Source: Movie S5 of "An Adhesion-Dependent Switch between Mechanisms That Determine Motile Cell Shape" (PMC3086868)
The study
The authors culture epithelial keratocytes from scales of the cichlid Hypsophrys nicaraguensis and plate them on glass coated with a polymer (PLL-PEG) carrying different amounts of RGD, a peptide that integrins bind. More RGD means stronger attachment. They measure cell shape, speed and edge movement.

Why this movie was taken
To follow one cell as it crawls from one adhesion strength to another, so that its behaviour can be compared before and after without long-term adaptation to either surface. The glass is micropatterned with 50 µm stripes: light regions were stamped with a high RGD-polymer concentration, dark regions back-filled with an intermediate one. The exact concentrations on this pattern are not given. Single-panel phase contrast of a live cell; no drug treatment is mentioned. The field of view may shift during the movie. Playback is 30× real time; the methods give 5 s between images for edge measurements, probably used here. No clock or scale bar is visible in the frames supplied.

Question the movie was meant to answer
Do the cell's shape, speed or edge behaviour differ between the two regions, and if so, when do they change?

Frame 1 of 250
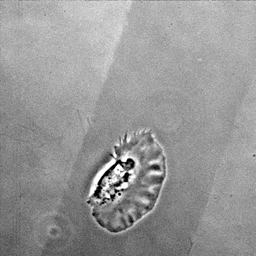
A fish keratocyte crawls by coupling two actin processes: actin polymerizes against the membrane along a broad, thin lamellipodium, while integrins gripping RGD hold the network so that growth pushes the edge forward instead of sliding the actin back. Membrane tension links front to rear, and myosin contraction, concentrated toward the rear in keratocytes, helps break old adhesions and pull in the cell body. Adhesion is therefore both traction and drag, and a stripe boundary changes it under a single cell within minutes, probably too quickly for long-term adaptation.

This cell is polarized and lies entirely on the darker, intermediate-RGD stripe. The thick, phase-bright body with its nucleus and granules sits at the rear, and the lamellipodium fans out toward the neighbouring high-RGD stripe, so the cell will probably cross that way, though one frame cannot show motion. The front has a continuous, slightly angular rim, and the bands behind it are probably folds or thickness differences in the sheet. Spiky projections along one rear flank look like retraction fibres, membrane still tethered as the edge withdraws; the opposite flank is smoother, so release may be uneven. This is the baseline for shape, speed and edge behaviour.

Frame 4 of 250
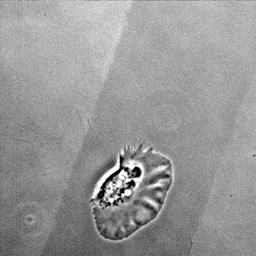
The keratocyte is crawling, and it is still wholly on the intermediate-RGD stripe, so this is baseline motility before any boundary effect. Judged against the 50 µm stripes, its body has moved roughly 2 µm in about 15 s, if frames are 5 s apart, or about 0.14 µm/s, which is in the usual keratocyte range. The heading is oblique: the cell gains about 1.7 µm toward the high-RGD stripe and about 1 µm along its own stripe, so it is closing on the boundary, though not straight across.

The lamellipodium advances about 2 µm along its broad rim, consistent with actin growth supported by integrin grip, while the spiky flank withdraws farther, about 4–5 µm. That withdrawal supports retraction fibres, with adhesions there probably being peeled off by myosin pull and membrane tension. The opposite rear corner moves much less, so the two flanks retract unequally and the cell may be turning slightly. Ridges in the sheet have lengthened between body and rim, perhaps because uneven contraction or retraction buckles it.

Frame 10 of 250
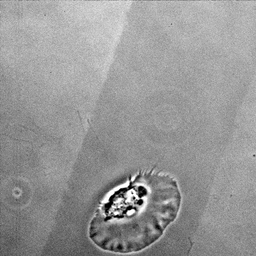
The keratocyte is turning as it crawls, by switching part of its side from protrusion to retraction. The retracting flank keeps withdrawing, by roughly 8 µm, and fine new retraction fibres spread along a stretch of edge that was smooth. At the opposite end the lamellipodium swells outward, so the fan swings to face more along the stripe. This supports the turn suspected earlier. Probably actin growth now loses to membrane tension and myosin pull on one side and wins on the other, and unequal adhesion could bias it the same way.

The body advances about 6 µm in roughly 30 s at the assumed frame interval, so its speed rises to about 0.2 µm/s as the turn proceeds. The long ridges shorten into patchier folds near the rim, suggesting that the strain buckling the sheet is transient. The cell remains entirely on intermediate RGD, with its front about 7 µm from the high-RGD stripe, so this turn happens without contact with stronger adhesion.

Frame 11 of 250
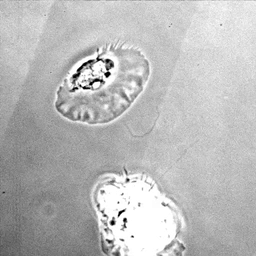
The keratocyte keeps crawling at its baseline pace. The field of view was moved between these frames, and measured against marks on the glass, the cell has advanced only about 1 µm in one 5 s step, in line with its earlier speed. Its body, retraction fibres and fan travel together, and a shallow notch in the leading rim has partly filled out. Probably actin growth there is catching up with neighbouring segments, since membrane tension tends to even out a rim. The cell has still not reached the high-RGD stripe, so this remains pre-crossing behaviour.

The shift reveals a large, thick, phase-bright mass with a thin spiky margin, probably a cell cluster or a rounded cell, about 18 µm ahead and apparently straddling the stripe boundary. It was out of view before. If the keratocyte touches it, contact could change shape or heading independently of adhesion. The faint curved line just ahead of the rim may be residue from an earlier cell.

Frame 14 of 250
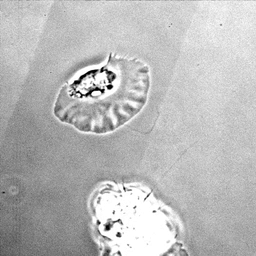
The keratocyte has settled into crawling mainly along its intermediate-RGD stripe. With the field steady, its body advances about 3 µm in 15 s, or 0.2 µm/s. The rim facing along the stripe advances similarly, while the flank nearest the high-RGD stripe gains only about half as much. Because the boundary slants across its path, that flank still closes on it, ending roughly 4–5 µm short. The split suggests actin growth outpaces membrane load at the front but is closer to balanced at the side. A dent in this flank opens and refills within seconds, beside folds that come and go, so local stalling looks correctable without stronger adhesion.

The spiky rear withdraws several micrometres and its retraction fibres shorten; one thick fibre persists, its tip drawn inward, so the tether is probably slipping or peeling.

The large mass also moves away, trailing fibres on its near side, so it is probably a motile cell or cluster; collision looks less likely than I suggested. The faint curved line bends as the rim approaches, so it is probably a loose strand rather than fixed residue.

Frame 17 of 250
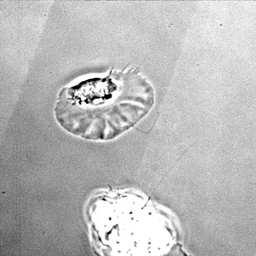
The keratocyte is squaring up behind its new heading. Its speed is unchanged, about 3 µm in 15 s, but its body swings more crosswise to travel, and the cell becomes shorter from front to rear and wider side to side. The rear flank withdraws roughly 4–5 µm while the front gains just under 3 µm. That mismatch probably reflects myosin pull clearing old adhesions after the turn. The thick fibre's tip moves along with the cell, supporting a sliding tether, while slanted fibres beside it mark other places of delayed release.

A shallow hollow in the front rim fills out, another correctable stall. A fold near the stripe-facing flank lengthens toward the body, consistent with in-plane compression, though its cause is uncertain. That flank has edged outward to about 3 µm from high RGD, still without contact.

The curved line stays put as the rim overruns part of it, weakening my loose-strand reading. The large mass retreats at a similar pace, trailing a long thread, so the gap is not closing.

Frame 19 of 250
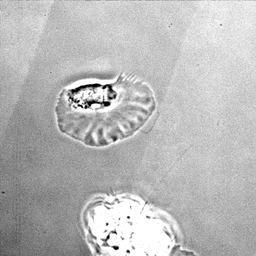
The keratocyte keeps its baseline pace while its rear straightens behind the new heading. Its body advances about 2 µm in 10 s at the assumed interval. The body end nearer the retraction fibres moves forward farther than the other, leaving the body nearly perpendicular to travel. Probably adhesions on that lagging side are giving way to myosin pull. The thick fibre now sits closer to the row of slanted ones, so either its tether slid sideways or it released and a neighbour took its place.

The front rim gains about 2.5–3 µm at its centre but less toward the far flank, making the lamellipodium slightly angular, so protrusion is locally uneven. The long fold weakens as shorter radial folds appear, again suggesting transient strain in the sheet.

The stripe-facing flank is now within about 1 µm of high RGD and may be touching it, though its halo hides exact contact. No distinct edge response is visible there yet. The large mass continues ahead at a similar pace.

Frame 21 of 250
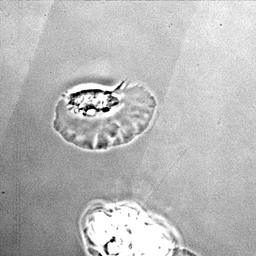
The keratocyte keeps its pace, but it is rounding its front and widening behind its heading. The body advances about 2 µm in 10 s, whereas the centre of the rim gains only about 1–1.5 µm, mostly in the first step. The front on the far flank, which lagged before, gains about 2 µm and spreads slightly outward, smoothing the angle. Probably actin growth there catches up while membrane tension restrains the centre. Because this widening is away from high RGD, it is unlikely to be a boundary response.

The rear now releases on both sides: short spikes appear beside the far end of the body, while the old row of fibres flattens. The thick fibre lengthens and darkens as its tip moves forward, perhaps by bundling with neighbours under myosin pull.

The stripe-facing side barely widens. Its forward part advances over most of the curved line to roughly the boundary, without a distinct edge change. The large mass moves ahead about 2.5 µm, and its near-side threads fade.

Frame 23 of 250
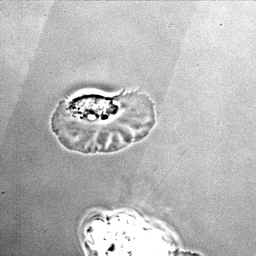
The keratocyte keeps its baseline speed while it levels its front and clears adhesions from the lagging side of its rear. The body advances about 2 µm in 10 s at the assumed interval, while the front centre gains only about 1 µm. The rear edge beside the thick fibre withdraws roughly 2–3 µm, and that fibre shortens, thins and bends until it nearly joins a row of short spikes reaching around the rear corner. Probably myosin pull and membrane tension are peeling its tether and spreading the load over many smaller attachments, so the bundling I suggested was short-lived.

The front nearest high RGD advances about 1–2 µm, overrunning the rest of the curved line. It reaches the boundary without clearly crossing, so this gain cannot yet be credited to stronger adhesion; the far flank recently caught up similarly. A small notch develops in this sector where a branching fold meets the rim, probably marking local drag or slower actin growth.

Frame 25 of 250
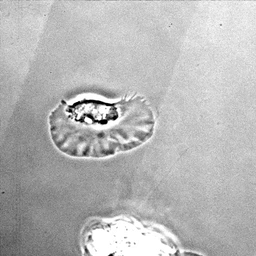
The keratocyte keeps close to its baseline pace, but the advance in its lamellipodium is now biased toward the side away from high RGD. Body and front centre each gain about 1.5 µm in 10 s at the assumed interval, and the far flank spreads outward about 1 µm. The stripe-facing flank barely widens. It sits at the boundary, perhaps just touching it, and the rim beside it flattens into a slanted segment. The notch seen earlier does not simply refill: it shifts along the rim toward the centre, while a fold develops parallel to this segment. Probably the zone of slower actin growth or greater drag travels along the front, so a fixed patch of glass is unlikely to explain it.

At the rear, the thick fibre is lost into a row of short, slanted ones. At the opposite corner a dark spike appears in the first step, then stays nearly fixed on the glass as the body advances, so a firm adhesion probably resists myosin pull there.

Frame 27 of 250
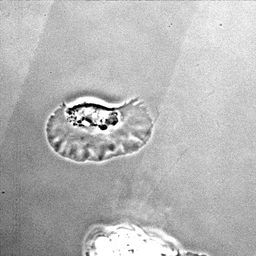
The keratocyte is slowing while its boundary-side flank sits at high RGD, and it slides slightly away rather than committing to it. Body and front centre each advance about 1.3 µm in 10 s at the assumed interval, roughly a quarter less than before. The far flank spreads outward about 1 µm, while the boundary-side flank starts to pull in. Probably actin growth wins at one side and yields to contraction and tension at the other, leaving width almost unchanged. The slanted front beside the boundary still advances about 1 µm, falling to almost nothing where it meets the flank, so protrusion is fading toward that side but has not stopped.

The notch broadens into this straighter segment, and a small new dent appears farther from high RGD. The parallel fold breaks into patches, again suggesting transient strain. Drag from an edge touching stronger adhesion could account for the slowing, but the asymmetry of a turning cell could too.

At the rear, the separate slanted fibres gather into a thicker strand continuous with the body's rear edge, probably concentrating contractile load. The opposite corner's dark spike shrinks and moves forward about 1 µm, so the adhesion I called firm is now slipping or releasing.

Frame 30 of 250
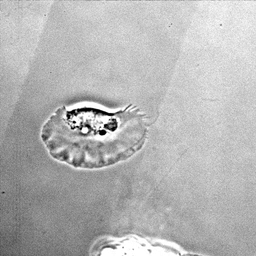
The keratocyte is shifting its lamellipodium away from high RGD by protruding on the far flank and retracting on the boundary side. Each flank moves about 1.5–2 µm in 15 s at the assumed interval, keeping width nearly constant, while the body hardly shifts sideways. Its forward gain is only about 1.7 µm, or 0.11 µm/s, little more than half its earlier speed. The lull began while the flank was at the boundary and persists as the flank pulls off it, so contact with stronger adhesion is a possible cause, though the cell is also changing direction.

The boundary-side flank turns from a smooth rim into a row of short spikes, which fits protrusion giving way to myosin- and tension-driven withdrawal. The earlier rear strand separates again into several fibres continuous with this row, so load is probably shared among many tethers. A thin curved thread lies beside the flank, either a membrane tether or the overrun line re-emerging.

The straight front segment, with its step, fills into a convex rim, another correctable lag. The boundary slants across the cell's path, so this sidestep keeps it on intermediate RGD; the cause could be stronger adhesion or the cell's own asymmetry. The large mass moves ahead faster, widening the gap.

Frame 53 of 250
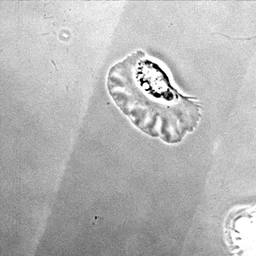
The keratocyte has turned away from the stripe edge it was skirting and is now approaching the high-RGD stripe on the opposite side. Its body pivots by about 30° and its outline by about 45°, while travel recovers from the lull to nearly 0.2 µm/s, about 20 µm in 110 s at the assumed interval before the field is moved. The former far flank becomes part of the front and wraps around that end of the body, while the spiky flank stays in retraction. Probably actin growth and myosin pull reinforce this asymmetry, since it persists after the cell leaves the first boundary.

A thin thread behind that flank stretches to a point near the first boundary, then comes free of the cell and goes slack. This favours a membrane tether over the re-emerging line I suggested.

Folds become more numerous and nearly radial, and a lobe with a notch develops in the rim, again suggesting uneven strain. Overall width is little changed. The front is roughly 3 µm from the new boundary, without contact, so this is still pre-crossing behaviour.

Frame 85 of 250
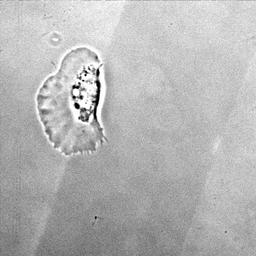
The keratocyte crosses onto high RGD front first, and it loses speed as it does so. Its leading rim meets the boundary about 20 s into the interval, half the cell is across by about 130 s, and at the end roughly 70% of its area and 60% of its body are over, leaving the lower rear flank and its retraction fibres on intermediate RGD. The body advances about 24 µm in 160 s at the assumed interval. It still moves at 0.19 µm/s with the front well across, then slows steadily over the last minute to about 0.12 µm/s or less. Stronger integrin grip could add drag; the timing fits, but the cell had also slowed earlier while skirting the first stripe.

The turn began before contact, so the boundary did not start it. However, the body axis holds steady until about 60 s, then swings some 40° within about 40 s, when a fifth to a third of the cell is on high RGD, so the boundary could have reinforced it. The cell first rounds, then widens crosswise. As speed falls, the flank near the body's upper end flattens; a new lobe then bulges about 5 µm outward, leaving a notch in the rim. Probably actin growth there escapes the neighbouring segment's restraint.

The opposite flank stops spreading and becomes spiky as it retracts. Folds fade during crossing but return, so no lasting smoothing is evident.

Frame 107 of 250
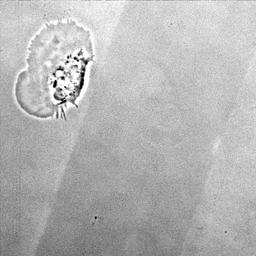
The keratocyte, now wholly on high RGD, protrudes in relays: one edge sector surges, then yields to another. The notch fills early and the fan swings toward the body's upper end, while the opposite flank turns spiky and withdraws into a tapered tail with long retraction fibres. As the tail pulls in, about 65 s into the interval, that flank reverses, and over some 40 s its edge moves out about 6 µm as a smooth lobe, while the former leading rim becomes spiky and pulls back about 2 µm. Only about a tenth of the edge now protrudes at any moment, against roughly a quarter on intermediate RGD.

The body advances only about 8 µm in 110 s at the assumed interval, less than half its baseline speed, which strengthens the case for slowing on high RGD. Probably stronger adhesion makes release costly and holds edge segments in place, so membrane tension smooths the rim less well and actin growth bursts out locally. Waves of protrusion and retraction are known in strongly adherent keratocytes. Smaller stalls and lobes occurred earlier, so this may exaggerate an existing tendency. The outline stretches first, then becomes more compact and two-lobed, so the cell has no settled new shape yet.

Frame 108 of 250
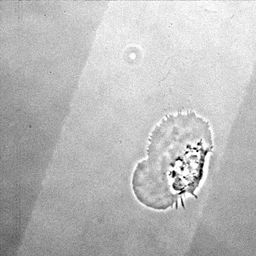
The keratocyte keeps shifting its protrusion into the new lobe while its body hardly moves. The field was moved between these frames, so I judge motion against the retraction fibres, whose tips are presumably still held on the glass. In one 5 s step at the assumed interval, the lobe's smooth rim spreads roughly 0.5–1 µm and reaches past the fibre tips, while the body gains too little to measure. The neighbouring spiky rim holds or slips slightly inward, and its short spikes look more distinct, so it is probably withdrawing from adhesions that still grip.

The notch between them persists. Actin growth in the lobe is therefore still local, probably because strong adhesion keeps the two sectors from sharing load evenly.

The new view confirms that the cell lies on high RGD, with its rear just inside the boundary it crossed. The next intermediate-RGD stripe is about 25 µm beyond the lobe, so a return crossing could test whether baseline behaviour recovers.

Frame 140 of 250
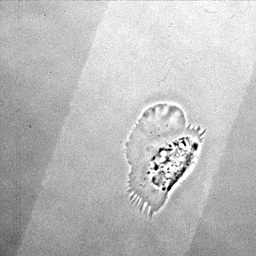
The keratocyte gains little ground on high RGD, because protrusion is confined to a short stretch of edge that sweeps around it instead of pushing a common front. The first lobe extends about 8 µm while the former leading rim collapses toward the body, drawing the cell into an elongated shape; the notch disappears through this withdrawal rather than by filling. The lobe then slows, turns spiky and starts to retract. About 50–60 s into the interval, at the assumed frame spacing, a smooth lobe starts from the flank beside it, which had just withdrawn, and grows some 12 µm, swinging steadily toward the body's upper end as the rim behind it becomes spiky.

This sideways travel, at roughly 0.2 µm/s along the edge, is a travelling wave like those of strongly adherent keratocytes. Probably actin assembly runs down locally and restarts beside the exhausted sector, while slow adhesion release prevents a shared front. The body moves only about 5 µm in 160 s, so slowing persists on high RGD.

Rear fibres release early, and a few granules spread into the lamella. The return crossing is no longer imminent.

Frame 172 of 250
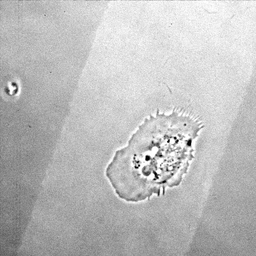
The keratocyte repeats its protrusion relay on high RGD, again renewing its edge without much travel. The upper lobe first spreads sideways around the body's upper end, filling the notch there. About 55–80 s into the interval, at the assumed frame spacing, it stops gaining; its rim turns spiky and then withdraws roughly 4 µm, leaving retraction fibres, with transient folds behind it. As that front fails, a small bulge appears on the opposite flank. It surges about 4 µm in roughly 30 s, then slows outward and widens toward the old tail, which has pulled in.

Probably actin assembly recovers where the edge had gone quiet while adhesions still pin the older rim, so the two sectors alternate rather than merge. The body shifts only about 4 µm in 160 s, extending the slow phase.

The formerly smooth rear becomes ragged, with a thin margin spreading beyond the body. The cell therefore looks less clearly front–rear polarized, perhaps because contraction no longer holds that side taut.

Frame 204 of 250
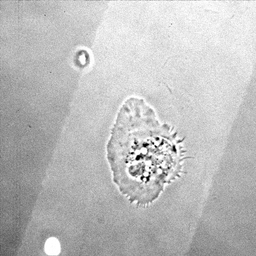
The keratocyte sends protrusion both ways along its edge from the recent lobe, and the two arms run out at different times. The lower arm gains about 3 µm early, then stalls and turns spiky. The upper arm sweeps over the formerly spiky rim, closing one notch and leaving another where it meets older edge. Between about 80 and 135 s, at the assumed frame spacing, it surges some 8 µm into a narrow lobe. Over the last 25 s its tip stops and folds appear behind it, so growth probably no longer outpaces tension and drag.

Re-protrusion where the edge had just retracted supports a travelling wave, with actin assembly recovering as old adhesions clear.

The opposite side withdraws up to about 8 µm, leaving retraction fibres around a rounder body. This partly restores the polarity I thought was fading, probably through renewed rear contraction. Yet the body shifts only about 4 µm in 160 s. Most of the edge is nearly still at any moment, with only about a twentieth of it protruding clearly, so brief local surges yield little travel on high RGD.

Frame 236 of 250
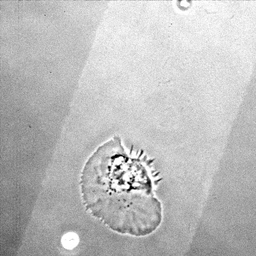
The keratocyte renews its protrusion relay, and this time the wave sweeps largely one way, letting its body follow. As the upper lobe stalls, a smooth bulge appears on the flank between the two older arms within about 25 s, at the assumed frame spacing. It surges roughly 9 µm outward by about 80 s, then stops there, with its rim growing finely ragged, while protrusion moves around the lower end of the body, overrunning the spiky lower arm and carrying a notch ahead of it. Restarting in a sector that had been quiet again suggests that actin assembly recovers locally, then runs down.

The upper lobe turns spiky and collapses by about 13 µm to a small point, and the rear withdraws behind new retraction fibres, probably through myosin pull and tension from the new lobe. Granules again spread into the lamella.

The body shifts about 9 µm in 160 s, roughly double the recent intervals but still under a third of baseline. A broader fan and cleaner rear partly restore polarity, so high RGD does not fix one shape.

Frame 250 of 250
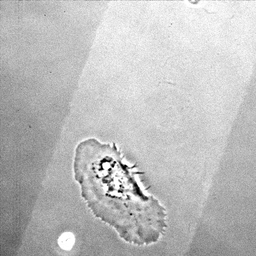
The keratocyte starts another round of its protrusion relay while its body contracts into a straighter rear. The lower lobe gains about 3 µm in the first 35–45 s, at the assumed frame spacing, then stalls and turns spiky. Over the last 25 s, a smooth lobe bulges roughly 4 µm beyond the upper front and leaves a notch beside the pinned, ragged middle rim. Actin assembly has probably recovered there while old adhesions still restrain the neighbouring edge.

The rear withdraws about 4–5 µm, its row of retraction fibres thins to a few, and a dark band forms along it, probably thickened by myosin-driven contraction. The body shifts only about 4 µm in 70 s, roughly a quarter of baseline.

The movie ends on high RGD. Slowing emerged late in crossing, and alternating lobes became dominant soon afterwards, which supports a rapid adhesion effect; without a return crossing, one cell cannot exclude drift in its own behaviour.

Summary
Keratocytes crawl when actin growth pushes a lamellipodium against membrane tension, integrins grip RGD, and myosin helps release and retract the rear. With 5 s assumed between frames, this cell spent roughly its first 4.7 min on intermediate RGD. It moved at about 0.2 µm/s as a mostly coherent fan whose small dents refilled within seconds. It skirted one high-RGD stripe (about 1.5–2.5 min), briefly slowing to 0.11 µm/s, then turned toward the opposite one and recovered. Its front touched that stripe at about 4.7 min, half the cell was across by 6.5 min, and all of it by about 8.5 min. Speed fell from 0.19 to 0.07 µm/s between about 6 and 8 min, and until the end at 20.8 min it ranged around 0.02–0.06 µm/s. On high RGD, protrusion no longer filled a broad front. A short smooth sector swept sideways around the edge at roughly 0.2 µm/s, left a spiky, withdrawing rim behind it, and was followed by another, about every 1.5–4 min. Most new waves started near the middle of the front. The rest of the edge was nearly still, so each surge yielded little travel. Stronger adhesion probably slows release and decouples edge sectors, letting actin growth proceed as local waves. Actin, myosin and tension were not measured.

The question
Yes for this cell. Shape, speed and edge behaviour all differ between regions. Frames 1, 17 and 27 show the fan on intermediate RGD; frame 108 shows two lobes on high RGD, and frame 250 an elongated, irregular outline with a ragged rim. Projected area barely changes, so the difference is loss of a stable outline rather than more spreading. Speed fell to roughly a third of baseline or less, and the share of edge that is clearly protruding fell from about a quarter to about a tenth or less. The change began during the crossing, 80–110 s after first contact: slowing from about frame 74, and the first new lobe at frames 79–81, when half the cell was across. Travelling waves were dominant by frame 107. That timing favours a direct adhesion effect over long-term adaptation. This is one cell crossing one way, without a return, so drift is not excluded. However, in the companion movies a cell on uniform intermediate RGD keeps a steady broad front, while one on uniform high RGD shows the same sideways waves, which makes adhesion the likelier cause.

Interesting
First, radial folds were prominent on intermediate RGD (frames 1, 17, 27) and weaker on high RGD (108, 250), though they returned in some fresh lobes. In the companion movies the cell on uniform high RGD is also nearly fold-free, and a cell crossing from low to intermediate RGD loses much of its folding. Stronger adhesion may hold the sheet flat against compression. Confidence is moderate, since phase contrast does not measure height. Interference reflection microscopy during crossings would test this.

Second, granules that were packed in the body later spread into the lamella on high RGD (clear in 250), as in the companion cell on uniform high RGD. The body may be flattening, or weaker inward actin flow may let them escape. I am fairly sure of the spreading, unsure of the cause. Volume imaging with actin speckle tracking, with and without blebbistatin, could separate these.

Third, the cell reached the first high-RGD boundary with one flank, slowed by about 40%, then moved away and regained speed, keeping its turn afterwards. Brief side contact may add drag without capturing the cell, or the lull may belong to the turn itself. Confidence is low from one encounter. Many crossings, sorted by approach angle and prior turning, with uniform-RGD controls, would tell.

